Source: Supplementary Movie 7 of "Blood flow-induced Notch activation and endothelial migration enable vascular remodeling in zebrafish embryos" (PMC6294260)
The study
The authors use live imaging of transgenic zebrafish embryos, altered blood flow, and cultured endothelial cells under flow to ask how intersegmental vessels (ISVs) of the trunk become a network of arteries and veins, and what part blood flow plays.

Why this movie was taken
It is part of the description of blood flow in the two kinds of ISV. The embryos are Tg(gata1:dsRed), in which all erythrocytes express dsRed, shown here in inverted grey (dark on white). Labels give 60 hpf (hours post fertilisation). Left: arterial ISV; right: venous ISV. Thin red lines drawn on each side appear to outline the vessel. The central drawing shows where the two boxed regions lie; its orange arrows mark flow direction. No treatment is named; the methods say embryos were imaged in medium containing MS222 at 28.5 °C. The printed clock runs from 0 to 10978 ms over 499 frames, about 22 ms apart. No scale bar is visible.

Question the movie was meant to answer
How do erythrocytes move over time in an arterial and in a venous ISV, and does their motion differ between the two?

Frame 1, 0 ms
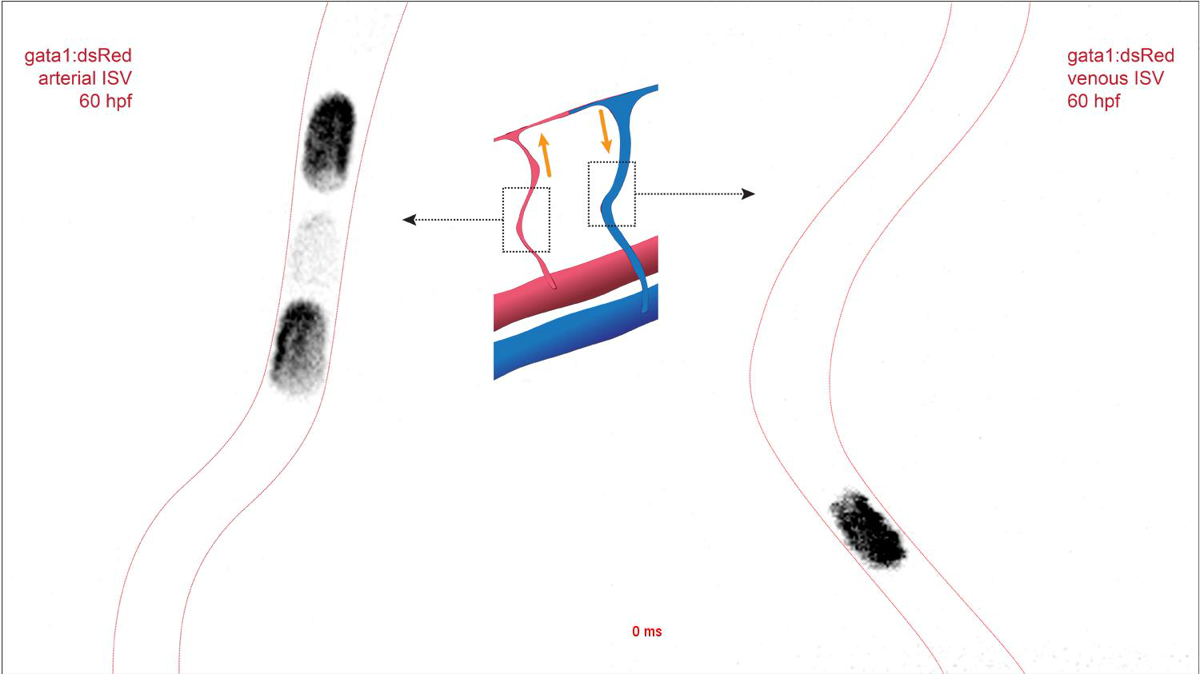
Intersegmental vessels are the narrow side branches of the zebrafish trunk circulation. The heart drives blood into the dorsal aorta, arterial ISVs carry it dorsally to the longitudinal vessel along the back, and venous ISVs return it ventrally to the posterior cardinal vein, as the drawing's arrows indicate. Endothelial cells form the tubes and feel the shear of the passing blood, a cue known from other work to influence vessel remodelling. Here only erythrocytes carry dsRed, so they act as natural flow tracers while plasma and endothelium stay unseen. The movie asks how erythrocyte motion compares in the two ISV types; being closer to the pump, the arterial ISV would be expected to show stronger pulsatility.

At 60 hpf both vessels already admit blood cells. The arterial ISV holds two strongly labelled erythrocytes in single file, with a faint one between them that probably has less dsRed or lies out of focus. The venous ISV holds one, just ventral to its bend. Each cell takes up well over half the outlined width and lies lengthwise along it, leaving a visible margin on each side, so the tube carries cells in single file without gripping them, if the outlines trace the walls. One frame cannot reveal speed, direction or cardiac phase.

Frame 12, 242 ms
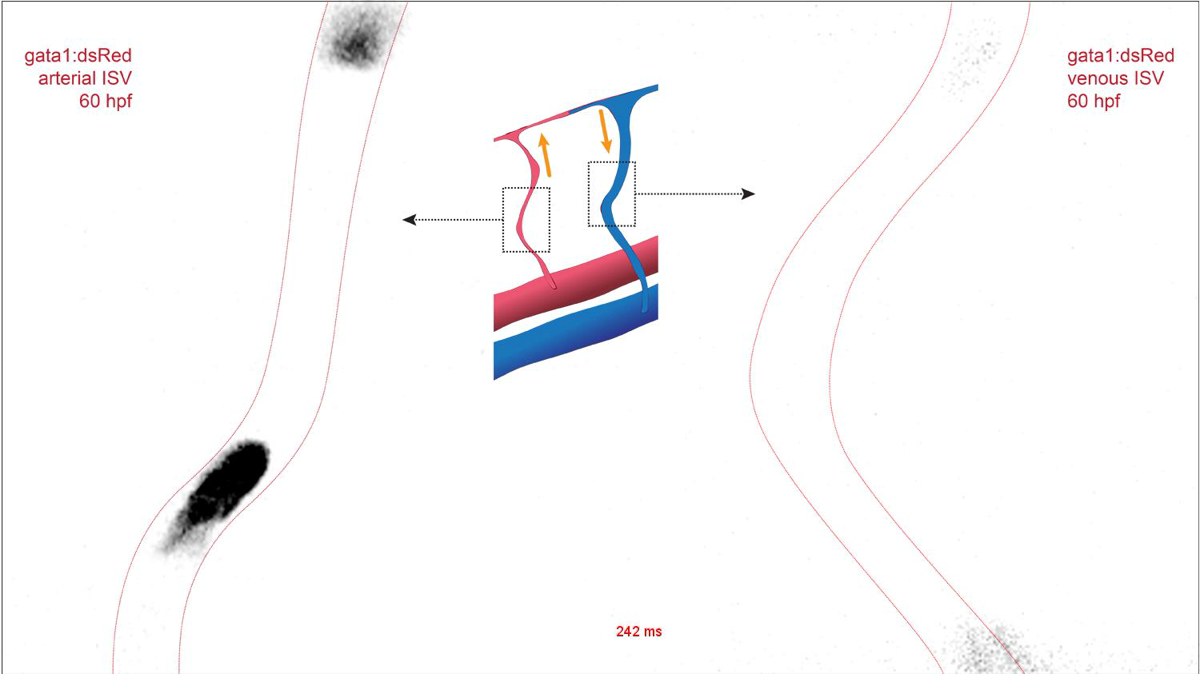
The arterial ISV has just carried its erythrocytes through a slow phase and into a surge, probably the pressure wave of one heartbeat arriving from the dorsal aorta. For about 130 ms the file creeps dorsally; then the rearmost cell accelerates about fivefold and is leaving the field by 242 ms. The creep probably reflects diastolic pressure still pushing blood forward, since the cells never reverse. The faint body moves with its neighbours, supporting its identity as an erythrocyte. The same surge brings a strongly labelled new cell up into the bend, with a fainter one pressed close behind it.

The venous erythrocyte instead glides ventrally at a nearly even pace, dimming as it exits, probably by leaving focus, while a faint cell enters dorsally. Upstream resistance and vessel compliance could have damped the pulse. One beat is thin evidence, and whether both vessels were recorded simultaneously is unknown, so their phases cannot be compared.

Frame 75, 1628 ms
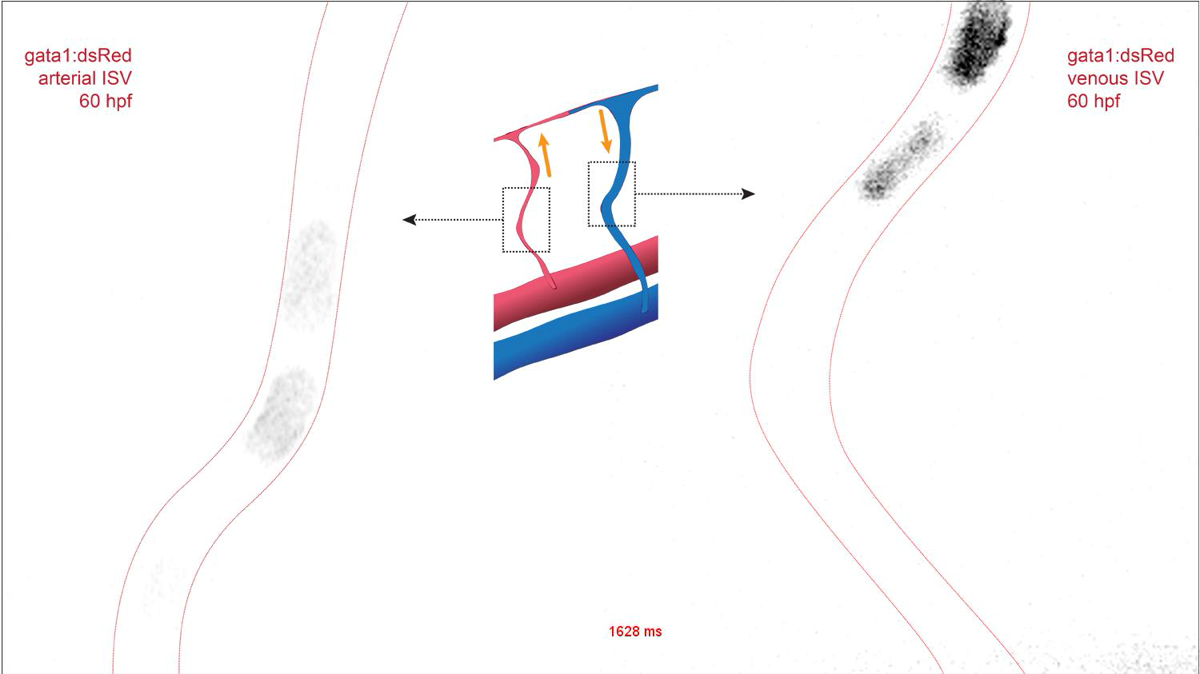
The arterial ISV keeps advancing erythrocytes dorsally in bursts and lulls, and the bursts now look like successive heartbeats. After the surge that began near 120 ms the cells wind down to a creep by about 560 ms, jump forward four- to fivefold from about 650 ms, creep again around 1500 ms, and are accelerating once more by 1628 ms. Bursts roughly 500 ms apart fit pulsatile aortic pressure at about two beats per second, with one beat near 1150 ms unseen because no labelled cells were present. The body in the bend at 242 ms resolves into at least three erythrocytes, which string out once past it.

The venous ISV conveys its cells ventrally without such jumps, but not evenly. Around 900 ms two erythrocytes at different points along the vessel slow together, then quicken together, so a weak pulse probably reaches the vein too. The later slowing near the ventral exit involves one cell, so it could be the next trough or a local effect.

Erythrocyte supply is irregular: the arterial segment holds no labelled cells from about 1080 to 1230 ms, then refills. Chance entry from the aorta probably explains this; unseen plasma may still have been flowing.

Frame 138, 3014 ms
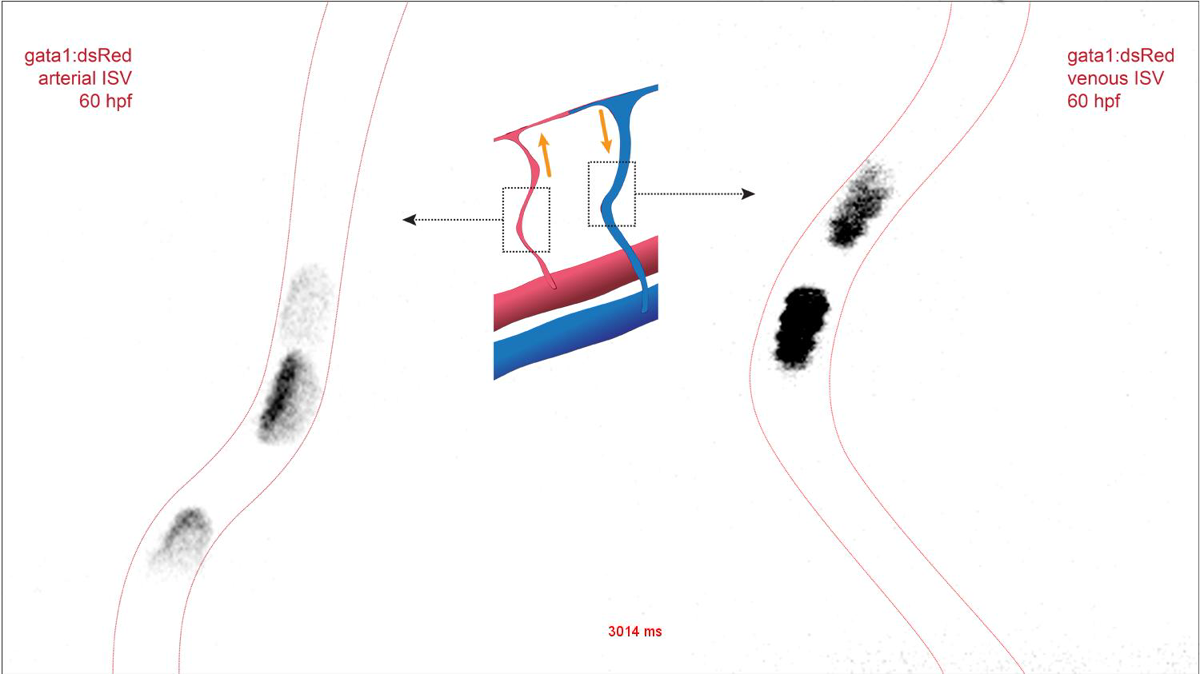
The arterial ISV receives three heartbeats in this interval, while the venous ISV keeps a weaker pulse of its own. Arterial erythrocytes burst dorsally near 1700, 2200 and 2700 ms, about 500 ms apart, and fall back to a creep between bursts. The third burst is the strongest so far, and it ends in the deepest lull: from about 2900 ms the cells just beyond the bend and within it move at less than a tenth of that burst's speed. Drive from the aorta has probably almost vanished for the moment, since cells at separate places stall together.

In the venous ISV, three erythrocytes travel ventrally around the bend in single file without changing order. Cells at different points along the vessel quicken together near 1950, 2400 and 2900 ms and slow in between, by about two- to threefold. Local geometry cannot explain shared changes at separate sites, so this is probably the heartbeat, reduced but not absent. Unlike the arterial cells, none comes close to stopping.

Venous supply is irregular too: the bend empties around 2550 ms, then refills, probably reflecting uneven erythrocyte arrival from upstream.

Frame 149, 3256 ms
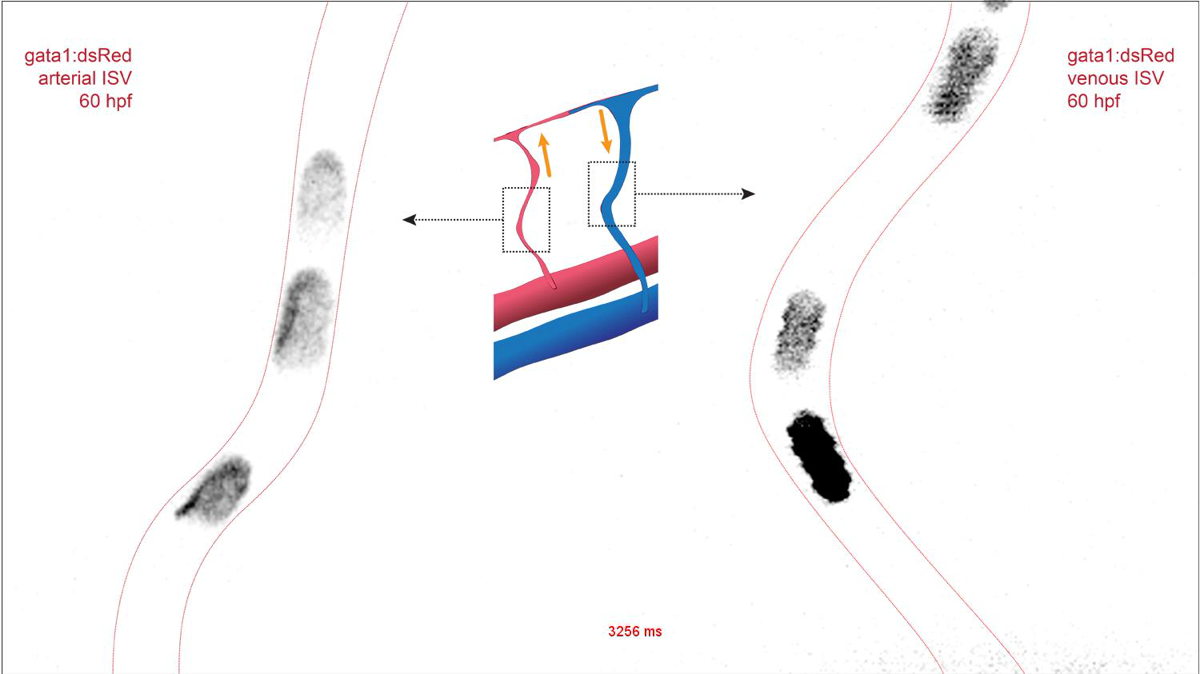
The arterial ISV stays in its near-complete pause and then surges. Its three erythrocytes, already stalled since about 2900 ms, barely advance until about 3190 ms, start moving dorsally by 3212 ms, then jump ahead together in the last 44 ms, more than ten times faster than during the pause. None reverses, so falling aortic pressure probably brought forward drive almost to zero before the next beat. The leading erythrocyte gains most ground, perhaps because lumen width or its path within the lumen differs.

The venous ISV never stops. Its cells continue ventrally, but all three slow after roughly 3120 ms: the one rounding the bend by about a quarter, the one just behind it about threefold. That second cell is entering the bend, where the outlined lumen is widest, so local slowing may add to its loss of speed. Shared slowing still supports a damped pulse reaching the vein.

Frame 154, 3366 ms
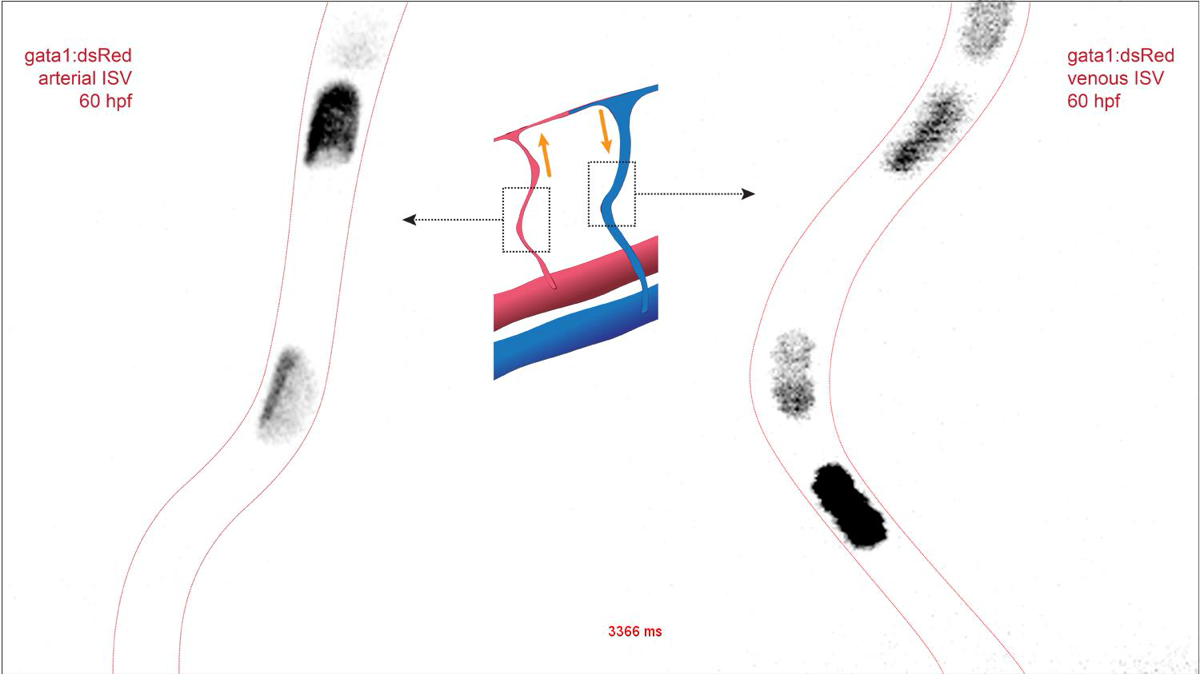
The arterial ISV carries its pulse through a peak and into decline, while the venous ISV shows no comparable surge. The middle arterial erythrocyte moves fastest around 3300 ms, then drops to roughly half that speed by 3366 ms, as expected when the systolic push wanes. The pulse is not expressed equally along the file: the leader slows earlier, letting the middle cell close in, perhaps because the lumen widens dorsally. The rear cell keeps a steadier, slower pace as it leaves the bend. The middle cell's dsRed intensifies within about 100 ms, far too fast for synthesis, so it is probably entering focus or turning, while the dimming leader may be leaving focus.

The venous erythrocytes continue ventrally in order and nearly evenly, with another entering behind them. Their slow phase has barely lifted by the end of this interval, so this venous beat is a weak one. How it lines up with the arterial surge cannot be read unless the two vessels were recorded together.

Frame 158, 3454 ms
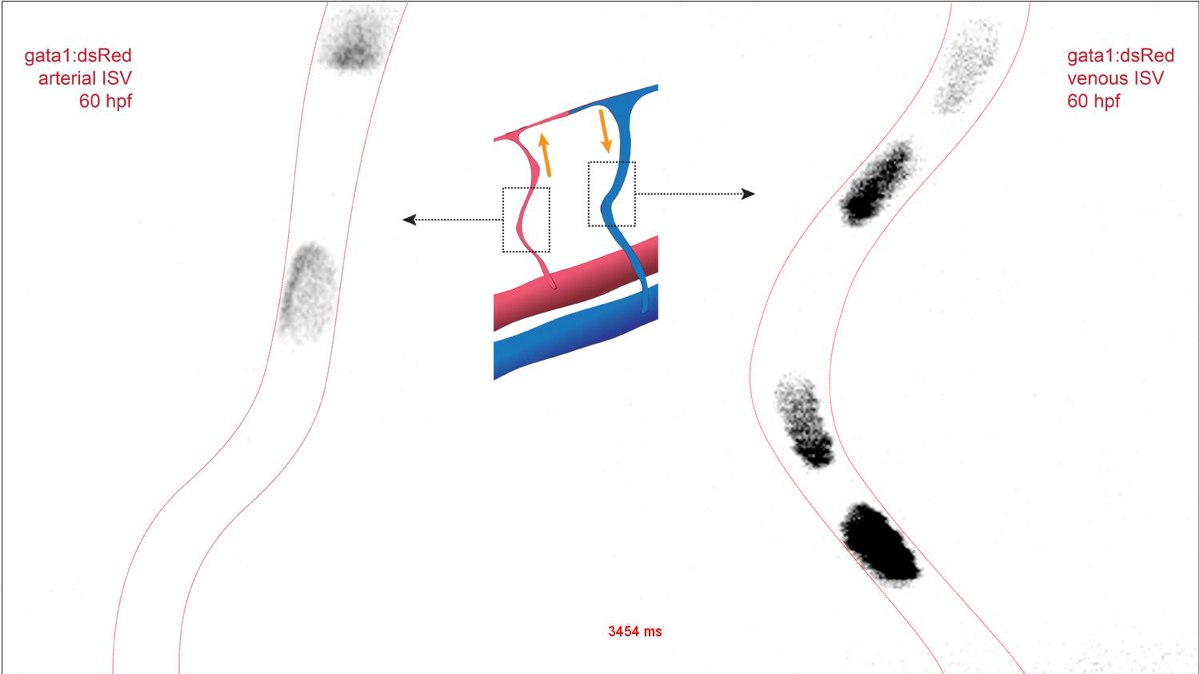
The arterial ISV now carries its erythrocytes dorsally without returning to the near-pause seen before the surge, and their speeds suggest that vessel shape matters as well as the heartbeat. The cell approaching the dorsal end holds a nearly constant pace, while the one leaving the bend speeds up by about a quarter. A falling pressure wave should slow both. If the drawn outlines trace the lumen, blood probably speeds up where the tube is narrowest beyond the bend and runs slower where it widens dorsally. The earlier note therefore probably gave too much weight to waning systole in explaining the leading pair's slowdown.

The venous ISV keeps its four erythrocytes moving ventrally, in order. Three hold nearly constant speeds, while the one leaving the bend quickens modestly and closes slightly on the cell ahead. Without a shared acceleration, this looks more like a local effect than an arriving pulse.

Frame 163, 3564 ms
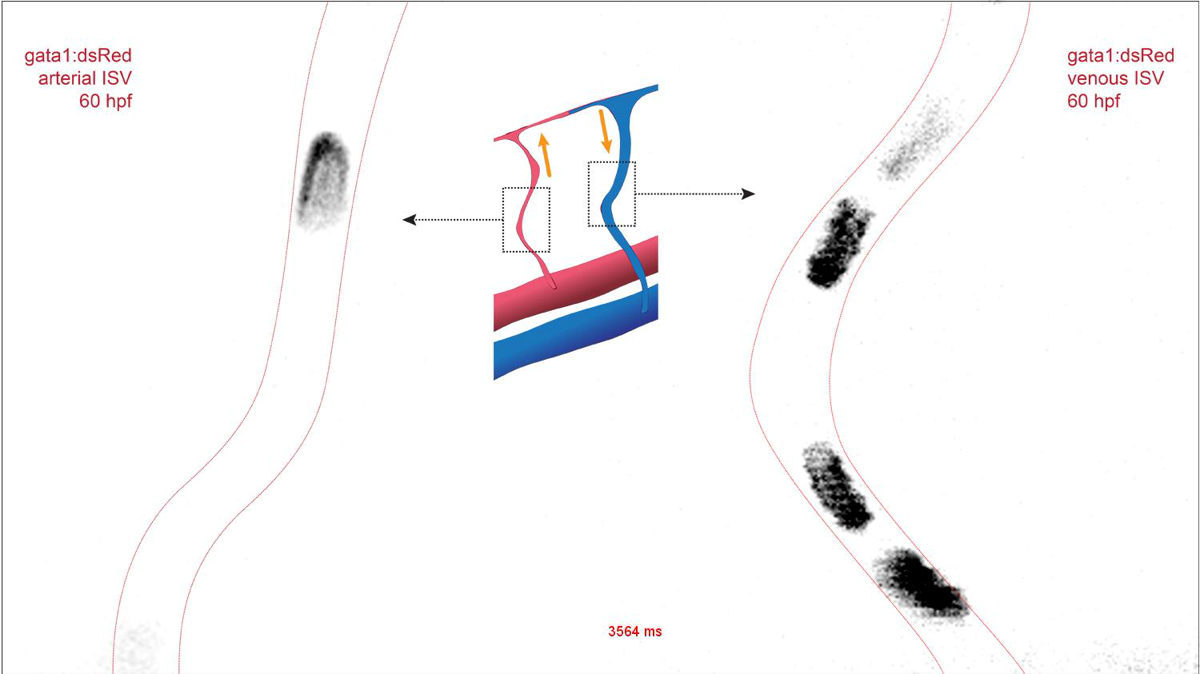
The arterial ISV is losing drive again as the pressure pulse probably wanes toward diastole. Its central erythrocyte keeps moving dorsally, but its steps shrink to a little over half their initial size within 110 ms, and the cell leaving ahead of it also slows. The mildly widening outlined lumen probably explains only part of this, so the last note may have shifted too much weight from heartbeat to vessel shape. A faint erythrocyte creeps in ventrally, ending a gap in supply. The central cell's dsRed strengthens along its leading end and one flank, probably as the cell turns or enters focus.

The venous ISV conveys its erythrocytes ventrally with much smaller changes in speed. The cell past the bend holds a nearly constant pace and closes on the slower one ahead, while the cell nearing the bend slows only slightly. This supports damping, although the slight slowing is too small to assign to a heartbeat.

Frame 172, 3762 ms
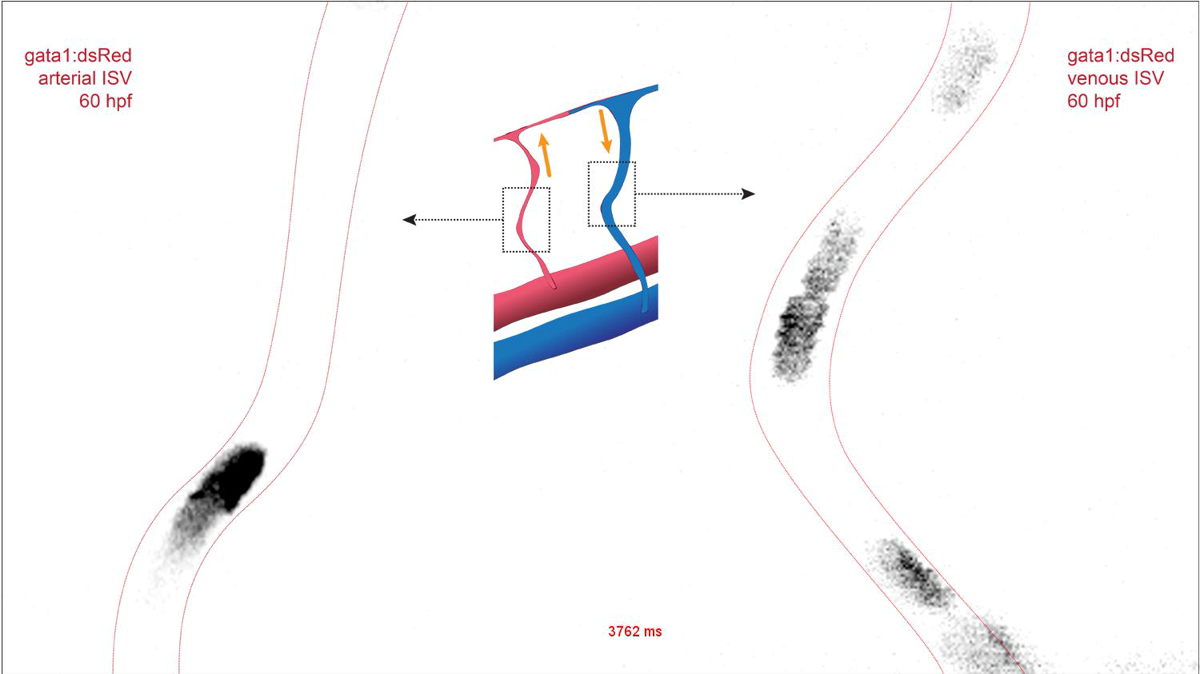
The arterial ISV receives its next pressure pulse, completing one cycle of bursts and lulls. Its dorsal erythrocyte creeps until about 3630 ms, then speeds up three- to fourfold and has almost left by 3762 ms. The cell entering ventrally accelerates by a similar factor into the bend. Because both ends speed up together, the heartbeat explains this better than lumen shape, supporting the waning-diastole reading. The steepest rise falls near 3680 ms, against about 3200 ms for the previous surge, so the interval is about 480 ms, or roughly two beats per second, plausible for an embryo in MS222, which lowers heart rate (PMC2291041). This lull was shallower than the earlier near-pause. The bend cell's sudden dsRed increase probably reflects entry into focus; its faint tail may be another erythrocyte.

The venous ISV shows no matching surge within this interval. Cells around and beyond the bend slow modestly late on, while those behind keep pace, one closing until nearly touching its leader where the outlined lumen widens. Several widely spaced cells dim together, so a slight focus shift is likelier than each leaving focus separately.

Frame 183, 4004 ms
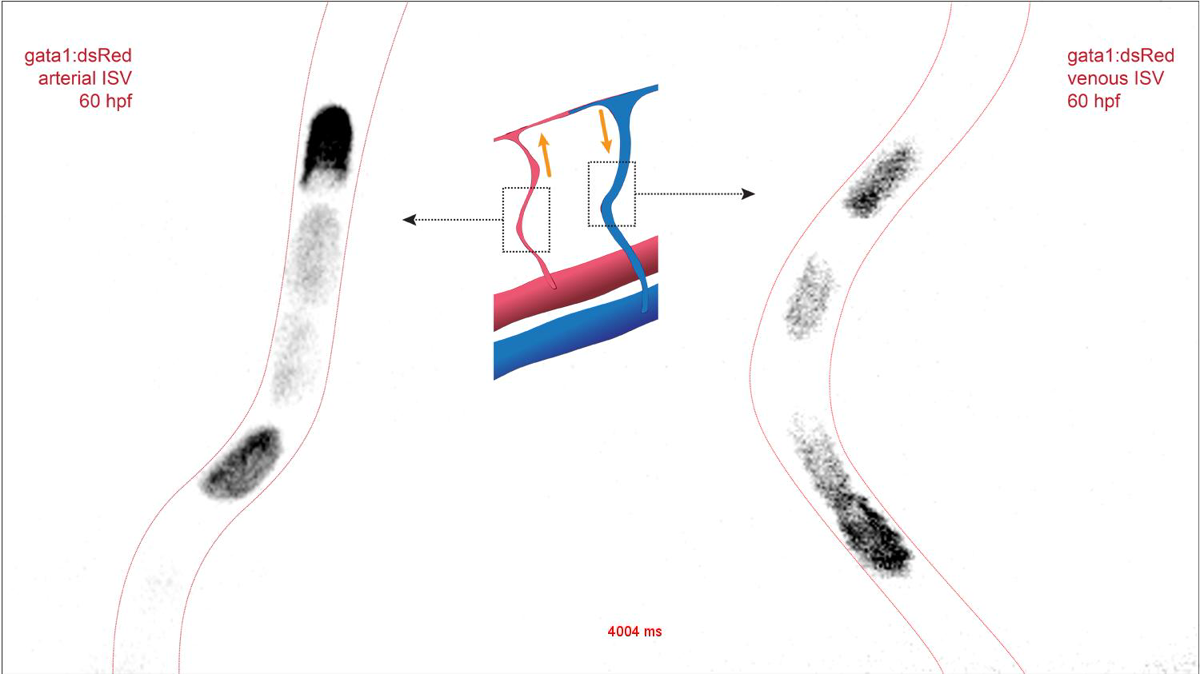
The arterial ISV passes through the peak of the new pulse and back toward diastole. Its leading erythrocyte runs dorsally fastest until about 3870 ms, then drops to less than half that speed, while a strongly labelled cell entering behind slows about fourfold on reaching the bend. Shared deceleration at separate sites again favours waning aortic pressure over lumen shape. The faint tail noted earlier proves to be two more erythrocytes: crowded and partly overlapping in the bend, they string out in single file once past it.

The venous ISV now shows a pulse of its own. The touching pair rounding the bend and the erythrocyte well upstream both roughly double their speed between about 3806 and 3900 ms, then slow without stopping; the newest arrival changes little. The late slowing in the last interval was therefore the trough before this beat. The venous rise here follows the arterial one by about 100 ms, but it followed by about 200 ms near 1700 and 2200 ms. A lag that changes so much from beat to beat is a poor fit to a wave crossing a fixed length of vessel, and suggests that the two panels may not share one clock.

